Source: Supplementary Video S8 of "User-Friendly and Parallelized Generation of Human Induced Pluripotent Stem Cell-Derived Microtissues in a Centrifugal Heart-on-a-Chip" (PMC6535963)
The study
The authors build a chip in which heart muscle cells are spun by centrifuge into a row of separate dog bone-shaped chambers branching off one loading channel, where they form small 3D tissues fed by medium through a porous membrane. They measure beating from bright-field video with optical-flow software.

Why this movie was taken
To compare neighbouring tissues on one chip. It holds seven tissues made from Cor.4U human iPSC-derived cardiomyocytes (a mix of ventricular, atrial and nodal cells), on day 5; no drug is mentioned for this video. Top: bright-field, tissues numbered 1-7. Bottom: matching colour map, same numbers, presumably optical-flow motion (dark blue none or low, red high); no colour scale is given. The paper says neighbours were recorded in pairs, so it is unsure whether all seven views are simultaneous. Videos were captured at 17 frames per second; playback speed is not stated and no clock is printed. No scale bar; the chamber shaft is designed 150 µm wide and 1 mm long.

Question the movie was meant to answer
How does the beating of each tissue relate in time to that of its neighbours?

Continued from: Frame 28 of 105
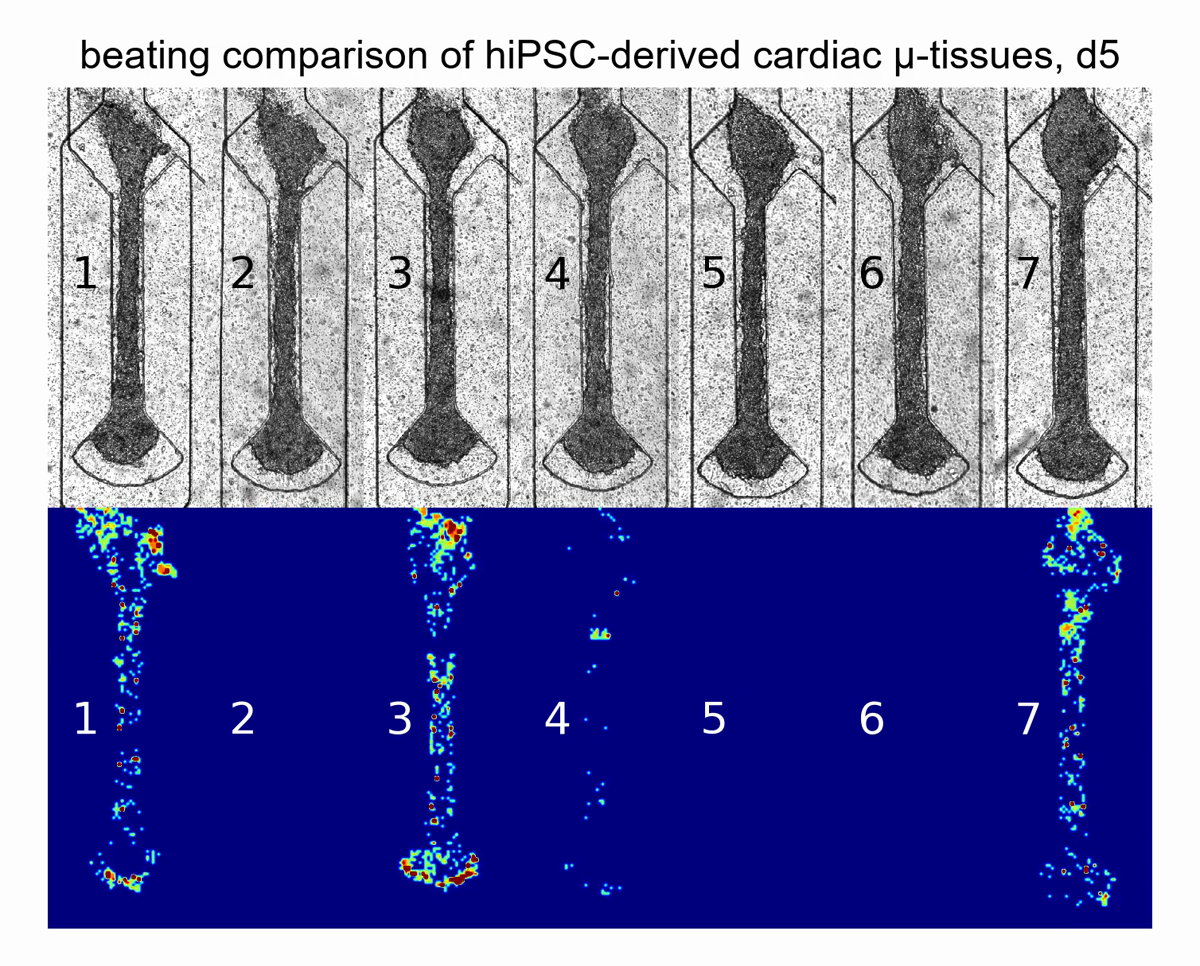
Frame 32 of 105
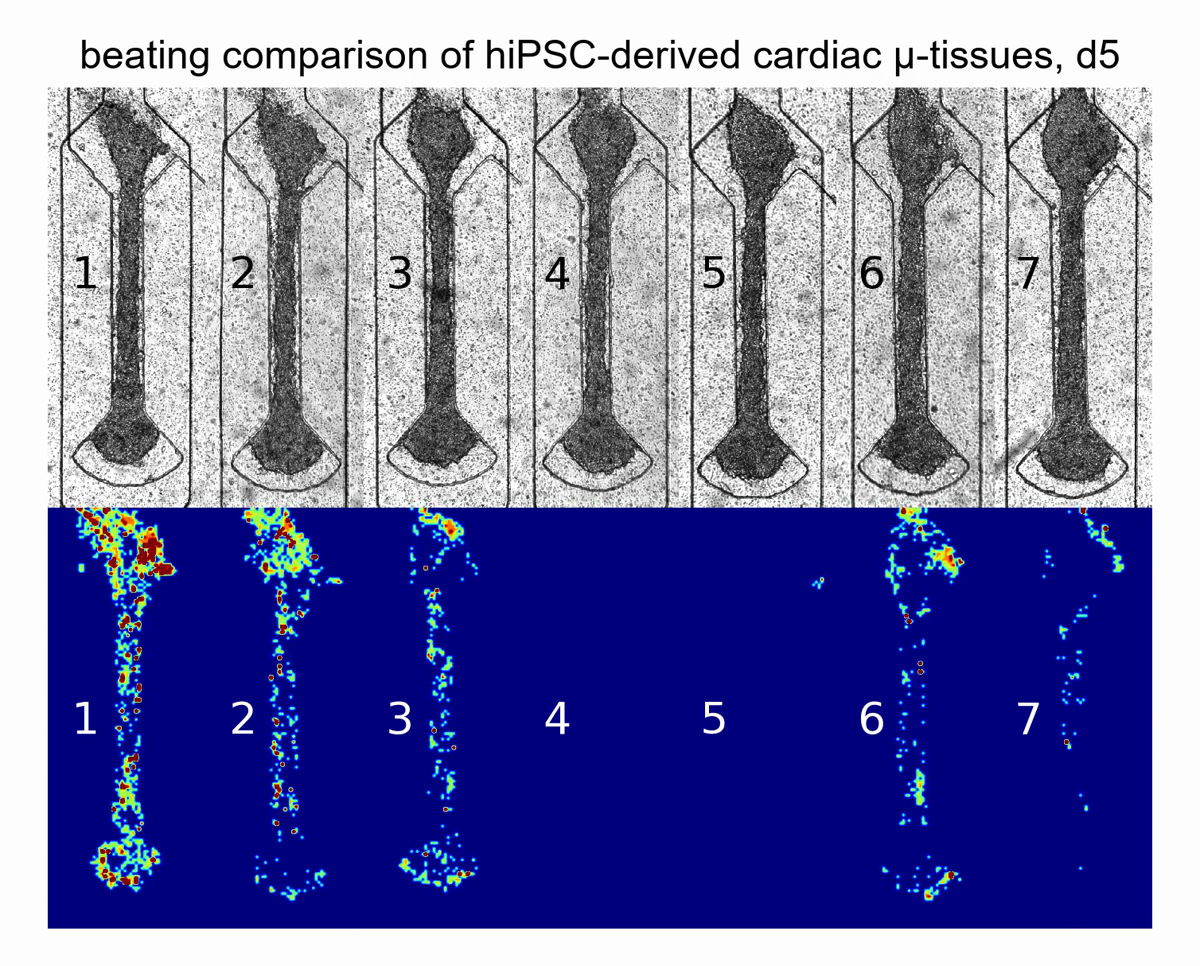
Tissue 2 again beats just after tissue 1, while tissue 6 restarts on a longer cycle. Motion appears through 2's shaft and channel-side knob about two frames after 1 restarted, against roughly three last time, a difference within the timing error. Both have run near 17 frames per cycle (about 1 s at the stated capture rate), so either weak coupling or two pacemakers of similar rate remains possible.

Tissue 6 moves from knob to knob about 23 frames after its earlier onset, some 1.4 s. It now follows 7 by about eight frames rather than six. If capture was simultaneous, this widening lag argues against fixed conduction from 7 to 6.

The loose clump beside the channel-side knob of 5 twitches again about 20 frames after its last beat, while 5 rests. Its recurrence supports spontaneous beating by cells that are not joined to the tissue.

Tissue 1 dips, most clearly in its blind-end knob, then surges again, passing from shortening into relengthening. Tissue 2's blind-end knob barely moves, so its cells may be weaker or restrained there. Tissue 3 continues its second, relaxing phase, 7 fades last along its channel-side flank, and 4 and 5 rest.

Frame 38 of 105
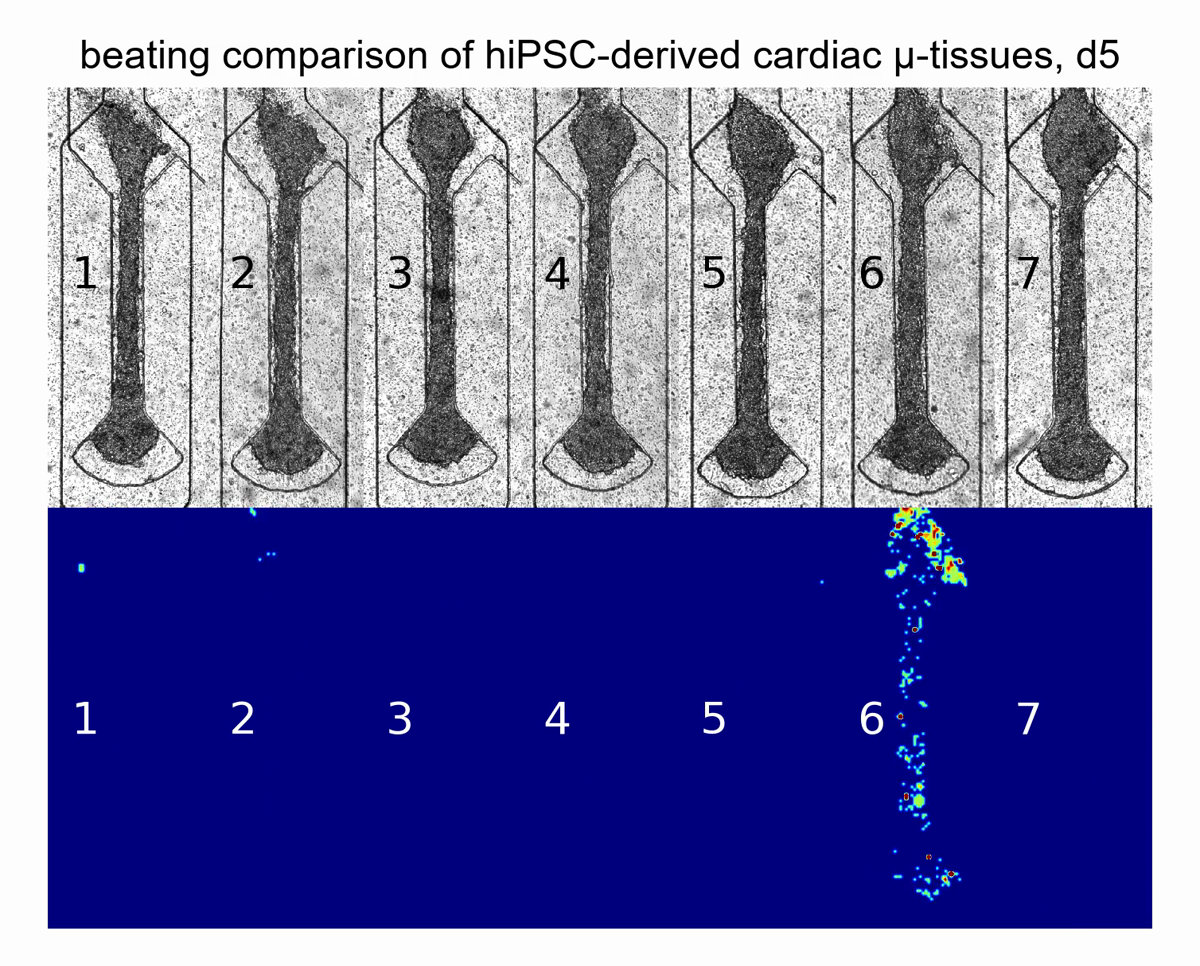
Tissues 1, 2 and 3 finish relaxing and return to rest, leaving only 6 in motion. Tissue 2 settles about two frames after 1, so its lag is carried through the whole beat, probably because the two strips shorten and relax over similar times. In 2, the channel-side knob briefly quietens while the shaft moves strongly, then surges a frame later, so its parts probably do not switch from shortening to relengthening together. Its blind-end knob also moves more clearly now, weakening my earlier suggestion of feeble cells there. In 3, the lower shaft quietens before the blind-end rim, but mid-shaft patches keep moving at least as long as the rim. The late motion is therefore spread along the strip and does not require recoil of the unattached end alone.

Tissue 6 dips by about a third before moving again, and is now fading.

Tissues 4, 5 and 7 stay still. Tissue 5 followed 2 by about four frames last beat, but has not restarted at least eight frames after 2 did. If capture was simultaneous, this growing gap favours a slower pacemaker in 5 over fixed-delay coupling.

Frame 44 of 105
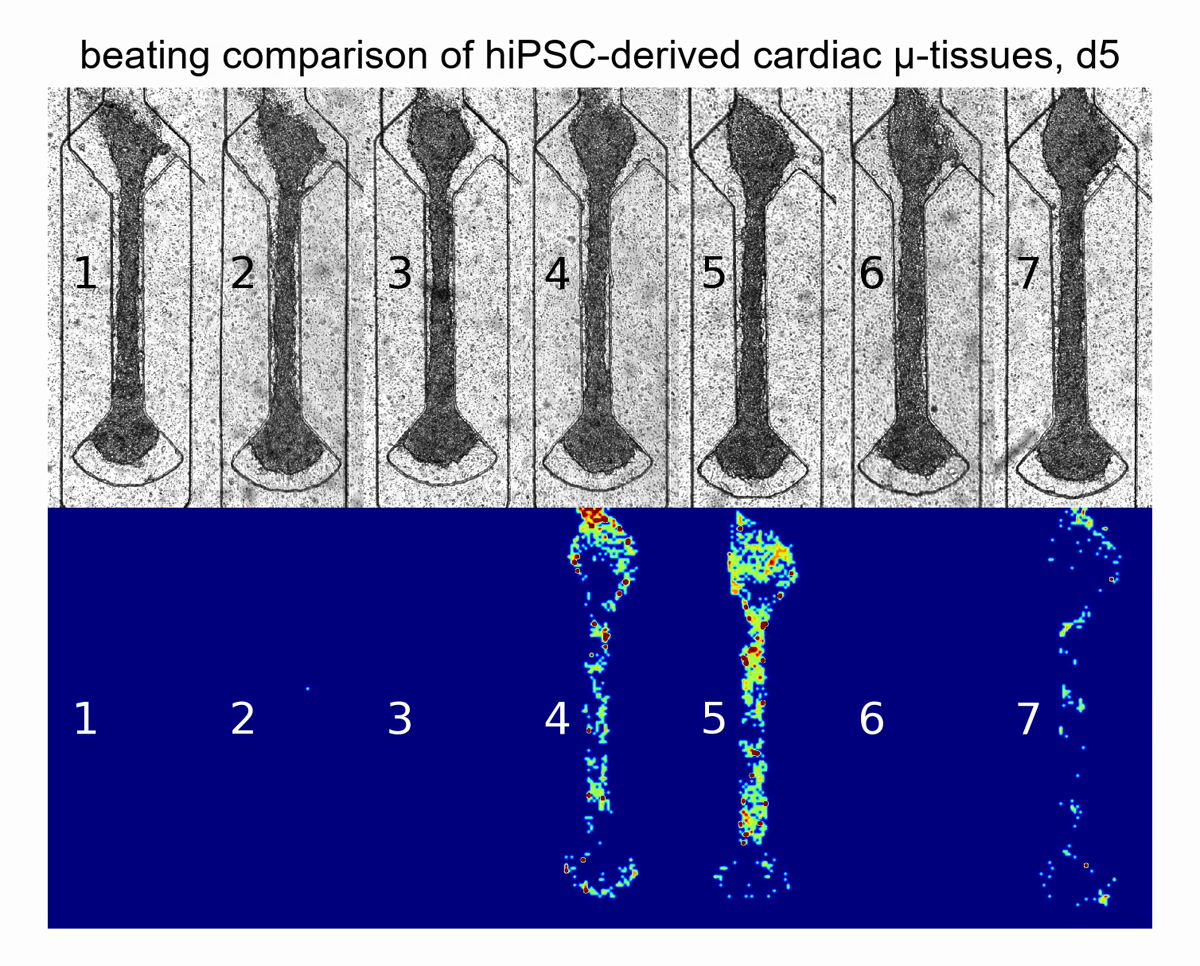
Tissue 5 starts its next beat just as 6 is relaxing to rest. Motion again appears first in 5's channel-side knob and neck, then fills the strip a frame later. This repetition points to a stable feature, either a pacemaking site near that end or a region that always moves most. Its knob then quietens and surges again after the neck does, so its parts probably do not begin relengthening together.

Tissue 5's cycle is about 22 frames (1.3 s at the stated capture rate), and it now follows 2 by about nine frames instead of four. If capture was simultaneous, fixed coupling between them is unlikely.

Tissue 4 also restarts after about 22 frames, strongest at its channel-facing cap, and again trails 5 by about three. Like 1 and 2, this pair could be weakly coupled or have similar pacemaker rates.

Tissue 7 restarts weakly after about 20 frames, near its previous 21, so its rhythm looks fairly regular. It now trails 4 by two frames rather than four. Tissues 1, 2 and 3 still rest.

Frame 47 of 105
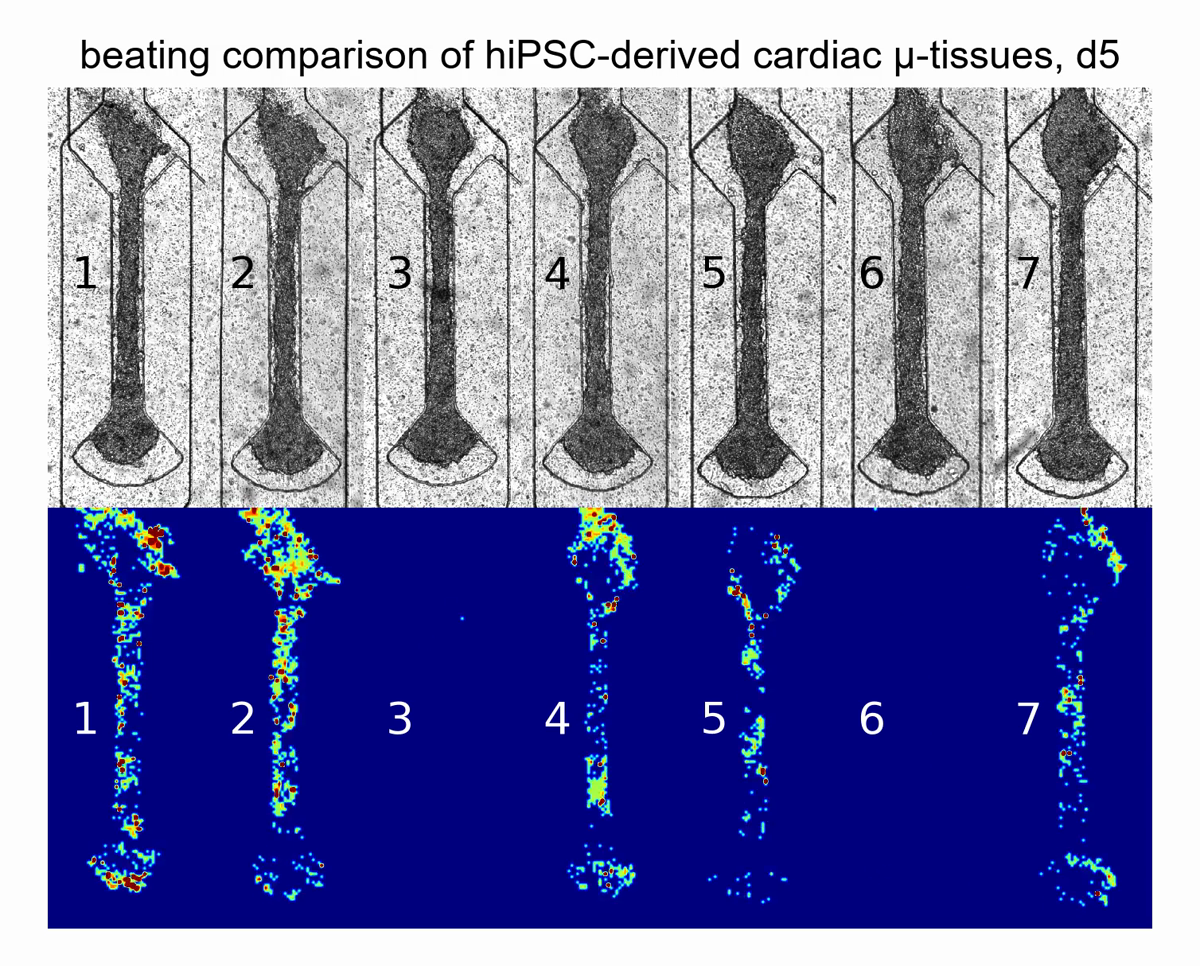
Tissues 1 and 2 start another beat in the same order: 1 begins first and 2 follows two frames later, and each has again cycled in about 17 frames (1 s at the stated capture rate). The lag has now been three, two and two frames. A nearly constant delay strengthens the case for weak coupling, but two pacemakers of almost equal rate would drift too slowly to show over three beats.

Tissues 3 and 7 do the opposite. Tissue 3 started with 7, then two frames after it, and is now still silent three frames after 7 restarted. If capture was simultaneous, this growing gap is what separate nodal-like pacemakers with unequal periods would produce.

Tissue 1 moves first mainly at its two knobs, with only sparse shaft motion, then throughout a frame later. Rapid excitation of the whole strip, with its ends displaced most, would look like this. In 2 the blind-end knob again moves little.

Tissue 4 dips and surges again, probably relengthening, as 5 fades and 7 weakens. Tissue 6 rests.

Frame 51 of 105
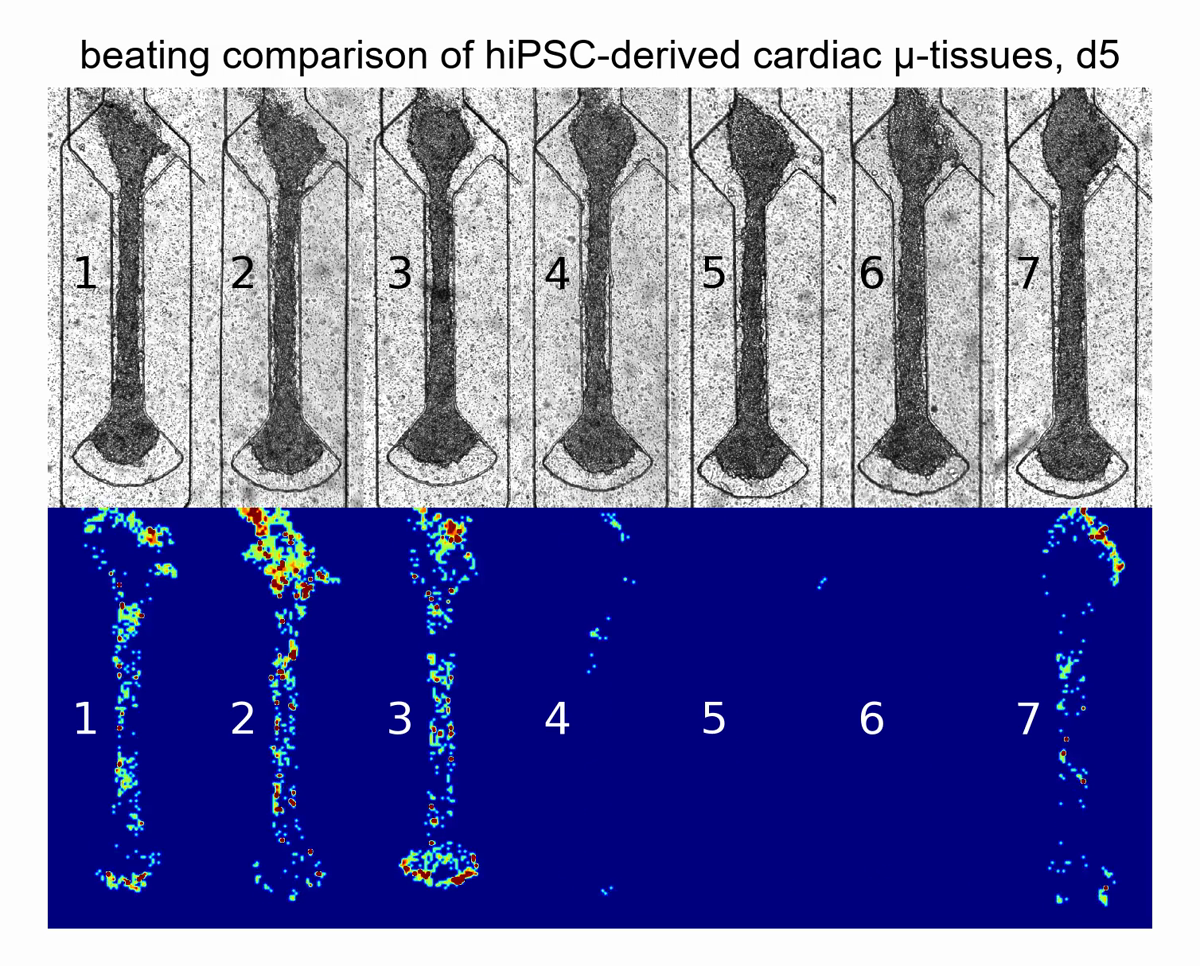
Tissue 3 begins its third recorded beat on its own schedule, about six frames after 7. That lag has grown from zero to two to six frames, while 3 has cycled every 24 frames or so (1.4 s at the stated capture rate) and 7 every 20 or 21. If capture was simultaneous, this is how two pacemakers running at separate, fairly steady rates would drift apart. Motion in 3 appears in both knobs and the shaft within one frame step, then strengthens most in the knobs. This onset is already stronger than the previous sparse one, so it was probably caught later in the beat and does not test my earlier hint that the channel side moves first.

The loose clump beside 5 beats again, about 18 frames after its last onset, as 5 comes to rest. In the same chamber, 5 cycles in about 22 frames, so the clump and the tissue evidently keep separate rhythms.

Tissue 1 dips and surges again, then slows, and 2 follows one to two frames later, so the pair keeps its order into the relengthening phase. In 2, the shaft surges first and the channel-side knob peaks a frame later, repeating the previous beat; uneven stiffness or tethering probably delays recoil there.

Tissue 7 is fading, 4 is nearly at rest, and 5 and 6 rest.

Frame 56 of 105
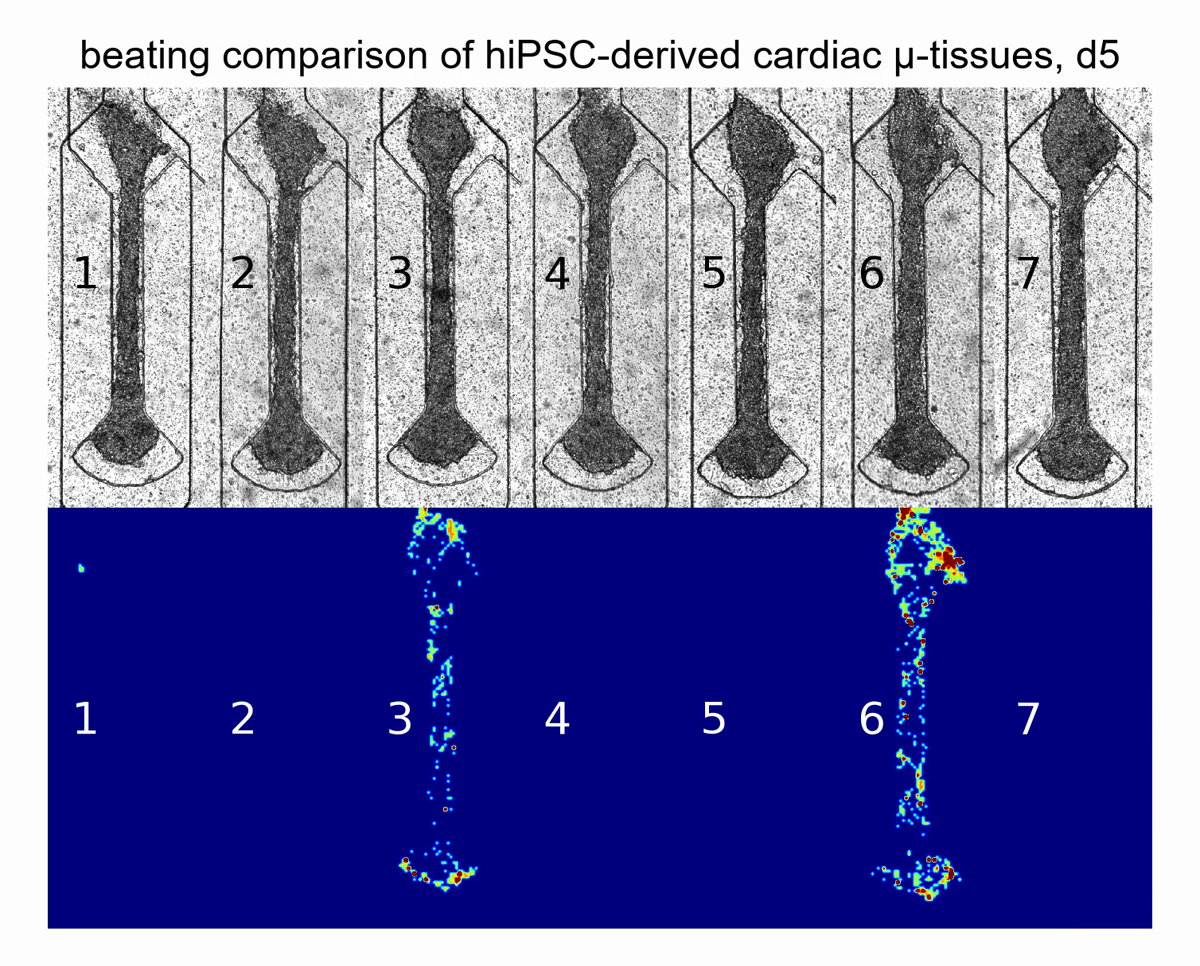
Tissue 6 begins its third recorded beat: sparse motion reaches from knob to knob, then strengthens one frame later, most at its channel-side flank. It has again cycled in about 23 frames (1.4 s at the stated capture rate), but its lag behind 7 has grown from six to eight to eleven frames. If capture was simultaneous, that steady widening argues strongly against fixed conduction from 7 and favours a slower pacemaker in 6.

Tissue 6 has also followed 3 by a nearly constant five or six frames, although 4 and 5, lying between them, run on different cycles. Similar intrinsic rates probably explain this, so the steady lag between 1 and 2 is weaker evidence for coupling than I suggested.

In 3, the blind-end knob nearly pauses while the shaft keeps moving, then resumes, probably reversing into relengthening at its own time; its rim again moves late. Tissues 1 and 7 settle to rest, and 2 follows one frame later. Tissues 4 and 5 remain at rest.

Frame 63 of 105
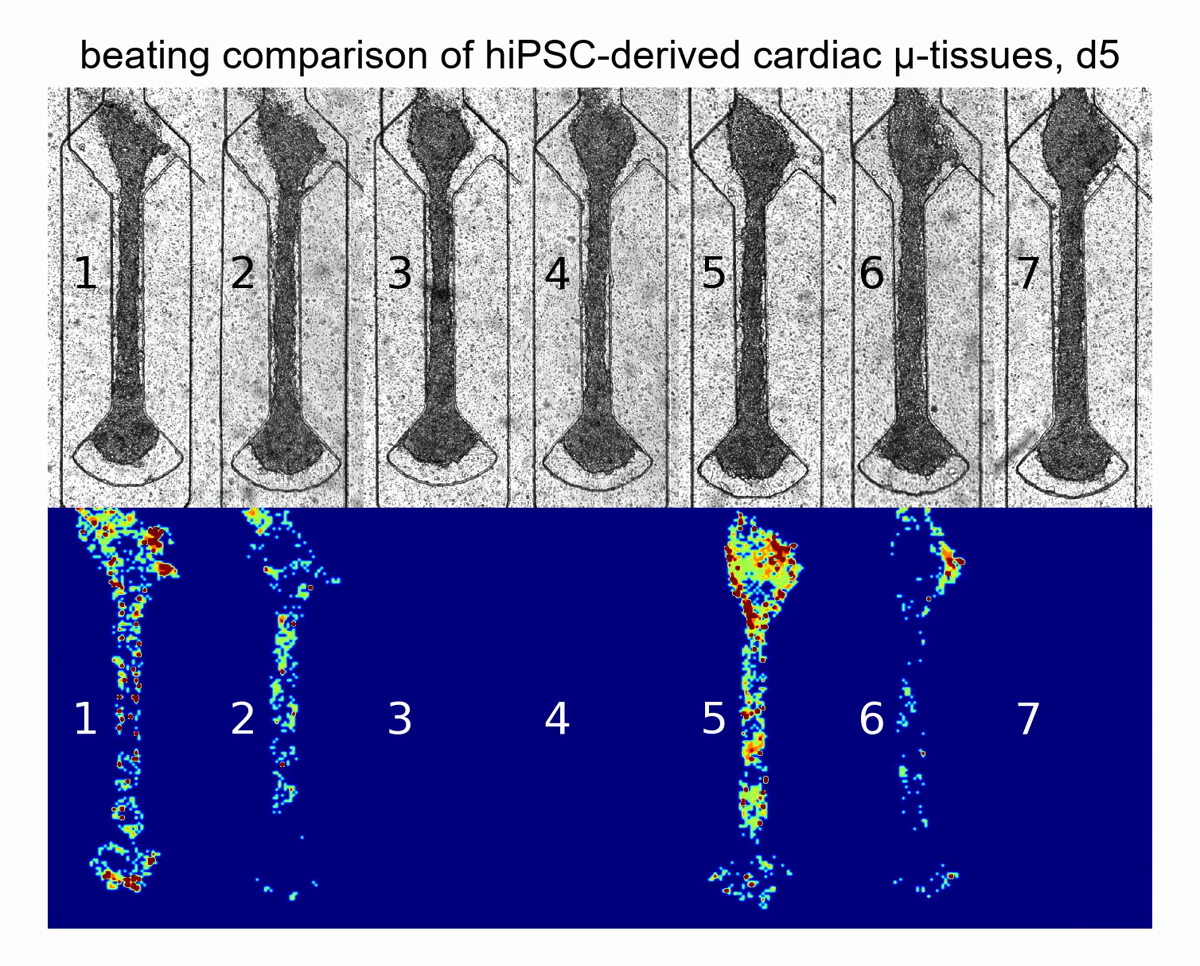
Tissues 5, 1 and 2 begin new beats in quick succession, and their order has changed. Tissue 5 starts first, again in its channel-side knob and neck before filling the strip, which strengthens the case for a stable local cause. Its cycle is about 21 or 22 frames (1.3 s at the stated capture rate). Tissue 5 followed 2 by roughly four frames, then nine, and now about fourteen, so it starts just before 2's next beat. Separate pacemakers with unequal periods would produce such drift, if capture was simultaneous.

Tissue 1 stirs faintly and 2 follows one frame later, against lags of three, two and two. This may be slow drift or timing error, and it further weakens fixed-delay coupling.

Tissue 5 shows no relaxation yet, its last two maps being similar because both span the move from rest to the shortened state. Tissue 6 dips, surges and fades as it relengthens; 3 comes to rest, and 4 and 7 stay still.

